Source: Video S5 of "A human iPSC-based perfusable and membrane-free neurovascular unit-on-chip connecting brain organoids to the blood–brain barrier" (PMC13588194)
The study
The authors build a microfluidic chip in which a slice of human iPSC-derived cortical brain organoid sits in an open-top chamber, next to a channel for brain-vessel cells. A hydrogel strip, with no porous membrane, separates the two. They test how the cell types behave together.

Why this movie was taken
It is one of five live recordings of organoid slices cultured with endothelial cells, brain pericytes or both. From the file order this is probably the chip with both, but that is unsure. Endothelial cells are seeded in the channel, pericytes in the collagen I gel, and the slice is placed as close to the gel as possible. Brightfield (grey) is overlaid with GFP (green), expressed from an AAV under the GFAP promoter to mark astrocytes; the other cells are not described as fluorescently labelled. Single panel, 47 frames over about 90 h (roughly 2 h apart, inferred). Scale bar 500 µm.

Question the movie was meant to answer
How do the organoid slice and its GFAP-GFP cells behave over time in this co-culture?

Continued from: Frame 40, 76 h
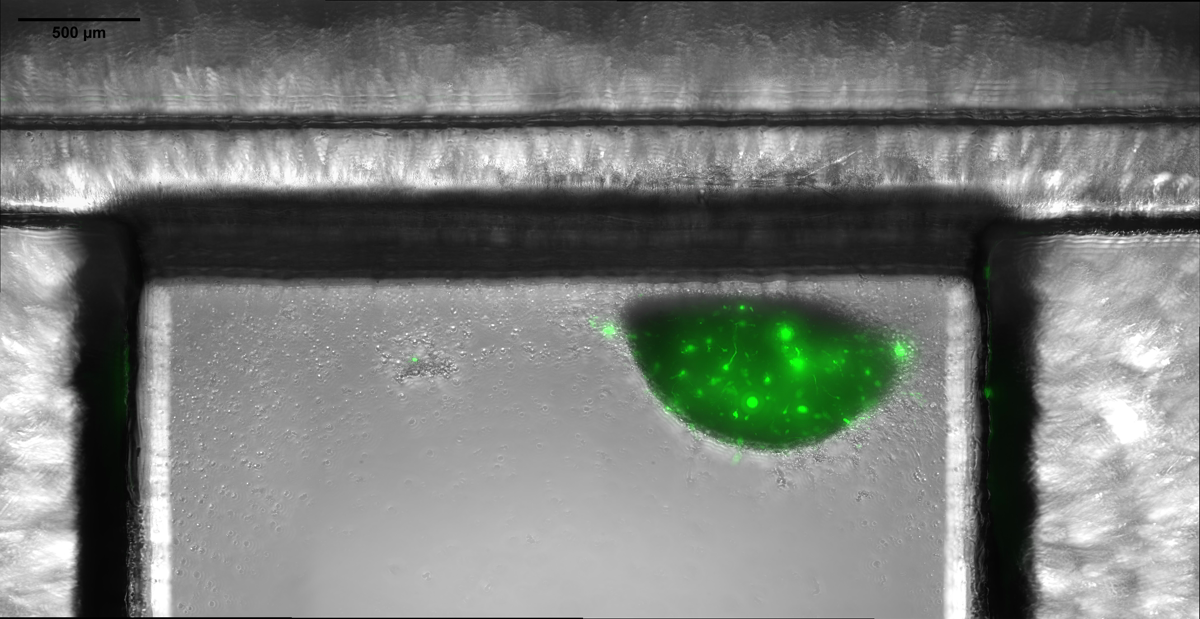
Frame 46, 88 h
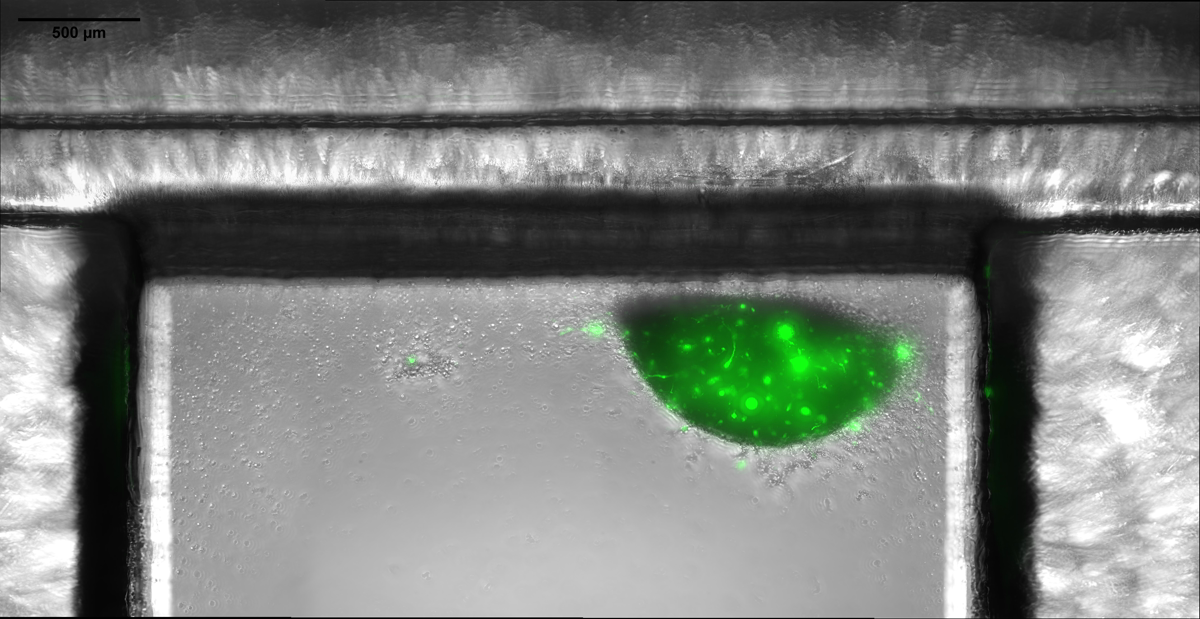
The slice is still shedding cells from its rim, and the slowdown of the first leaver noted at 76 h now looks like a pause. The GFAP-GFP cell beyond the corner away from the near side wall advances another 55 µm or so, mostly before 82 h, while the tissue edge follows by about a third as much. From 84 h it sends a single thin extension along the gel edge, as in protrusion-led crawling. The opposite corner cell stays nearly still.

A labelled body at the far margin is now about 100 µm clear of the tissue, labelled cells bulge from the side-wall flank from about 80 h, and the unlabelled fringe grows broader and more branched. This strengthens the case for living outgrowth, but brightfield cannot tell neurites from migrating progenitors or glia.

Inside the opposite flank, a labelled cell appears to migrate within the tissue. Its process lengthens toward the margin first, then its bright body follows along it, about 80 µm in all and mostly after 82 h. Such two-step movement is typical of migrating neurons (PMC7490296), and human outer radial glia also jump along their process (PMC7467727), so a radial-glia-like progenitor is possible. The longer central process thickens and its tip bends sideways, suggesting remodelling. No labelled bridge to the gel is visible.

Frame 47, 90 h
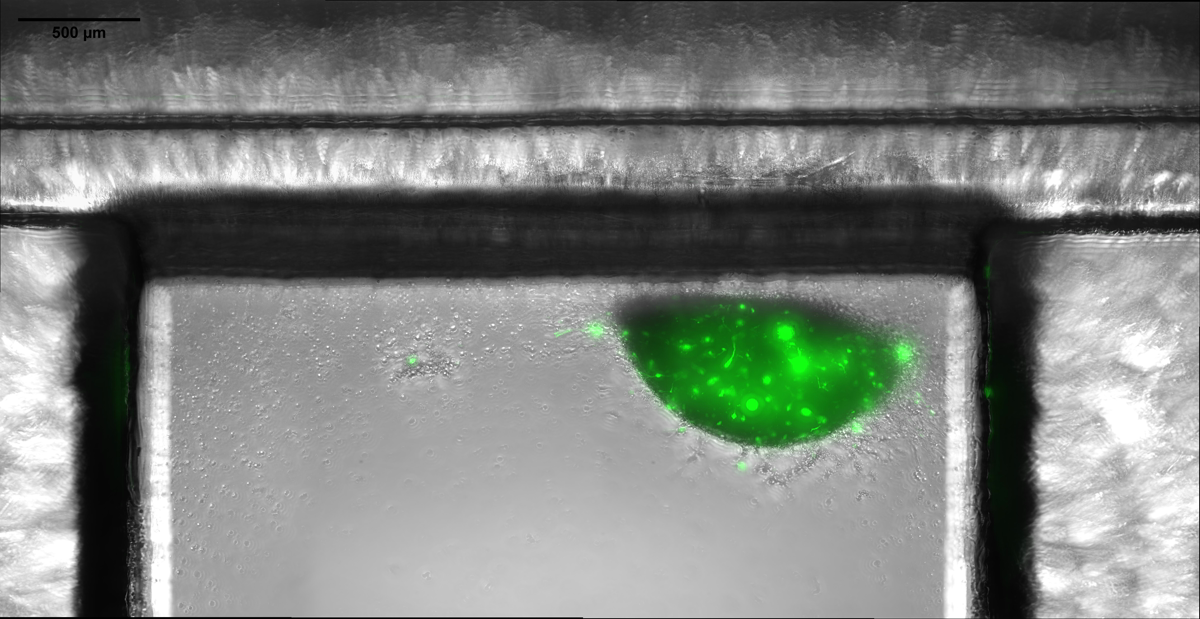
The slice keeps its shape over these last two hours while labelled cells move and remodel quickly. The first leaver's body hardly moves, but its thin extension reaches about 20 µm farther along the gel edge, so it is probably still probing the floor. The opposite corner cell and the body beyond the far margin stay in place.

Inside, the migrating cell of the opposite flank takes another step. Its body advances about 20 µm toward the margin and rounds up, while the process ahead of it shortens between body and tip but now reaches the margin. This is translocation of the cell body into its leading process, not retraction. The long central process loses the link to its sideways tip and shows a small branch the other way while its base stays put, weakening the case for sustained elongation; a small depth change could mimic this.

By the end, the slice is a cohesive core with brighter reporter, a broader outline and a rim of GFAP-GFP cells, labelled strands and unlabelled outgrowth on several sides. No labelled bridge reaches the gel, so this movie shows neither astrocyte-vessel contact nor gel-directed attraction. GFAP-GFP alone also cannot exclude radial glia among the labelled cells.

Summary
The slice is a human cortical organoid tissue whose GFAP-GFP cells, probably astrocytes or radial glia, sit beside a collagen gel that vascular signals and migrating cells could cross. Resident labelled cells brighten in place from the first hours, and total signal keeps rising to 90 h without a plateau, as expected if AAV-delivered GFP accumulates; rising GFAP transcription could contribute. The periphery reshapes from the start around a steadier core. By 90 h the dark tissue has widened along the gel from about 0.92 to 1.12 mm and shortened across that axis from about 0.70 to 0.58 mm, with little change in area, so tissue is redistributed rather than spread thin. Unlabelled outgrowth starts on the side-wall flank at about 50 to 55 h, joined by labelled strands from about 59 h, and by 76 to 90 h it surrounds much of the rim. Between 57 and 65 h a labelled corner cell clears the tissue, then crawls intermittently behind a long extension. Inside, processes lengthen, bend and branch, and one labelled cell body moves about 100 µm toward the margin behind its leading process between 76 and 90 h. The core stays cohesive throughout.

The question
The movie answers this partly. The slice survives as a cohesive tissue, broadens along the gel side (12, 41, 65 and 90 h) and begins outgrowth. Its GFAP-GFP cells become much more detectable, mostly stay in place, and a few migrate within the tissue, reach the rim or leave it (65, 88 and 90 h). No labelled cell visibly bridges into the gel. Outgrowth also points away from it, and the middle of the gel-facing edge recedes by about 40 µm between 29 and 90 h, so attraction to vascular cells is unsupported. The dark gel-side band does not necessarily hide labelled cells: in another recording from this study, where the slice comes to touch the gel edge, labelled processes are visible over that band. Unlabelled cells there would still be hidden. Rising reporter and rim outgrowth also occur in the companion recordings, including slices lying well away from the gel, so neither is special to this slice. Vascular cells are not identifiable and the culture conditions of the recordings are not marked, so co-culture effects cannot be judged.

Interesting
First, the slice becomes roughly D-shaped, with its long side along the gel, instead of rounding up. The corner away from the near side wall leads, while the other corner slips away from the gel. The tissue may adhere preferentially along that boundary, or simply be confined by it. The shape change is clear, its cause uncertain. Cell-free gel, a slice placed far from the gel, and myosin or integrin inhibition would separate these.

Second, labelled cells move in two ways. The first leaver crawls along the gel-side edge within a zone of unlabelled outgrowth, its extension pointing the same way; this could be guidance by the edge, by deposited material or by those neighbours. The cell inside the flank advances by process extension followed by body translocation, as migrating neurons do (PMC7490296) and as human outer radial glia can (PMC7467727). GFAP is also expressed in radial glia (PMC11660530), so either cell could be a progenitor rather than an astrocyte. Confidence is moderate for migration, low for identity and guidance, because these are single cells. Many tracked cells, with GFAP, SOX2, HOPX and DCX staining, would test both.

Third, a GFP spot appears in the detached floor cluster by 41 h, is bright by 53 h and persists to 90 h. It may be a shed organoid cell expressing late, or a vascular cell carrying AAV. The signal is clear, its origin unknown. Separately tagged cell sources would settle it.

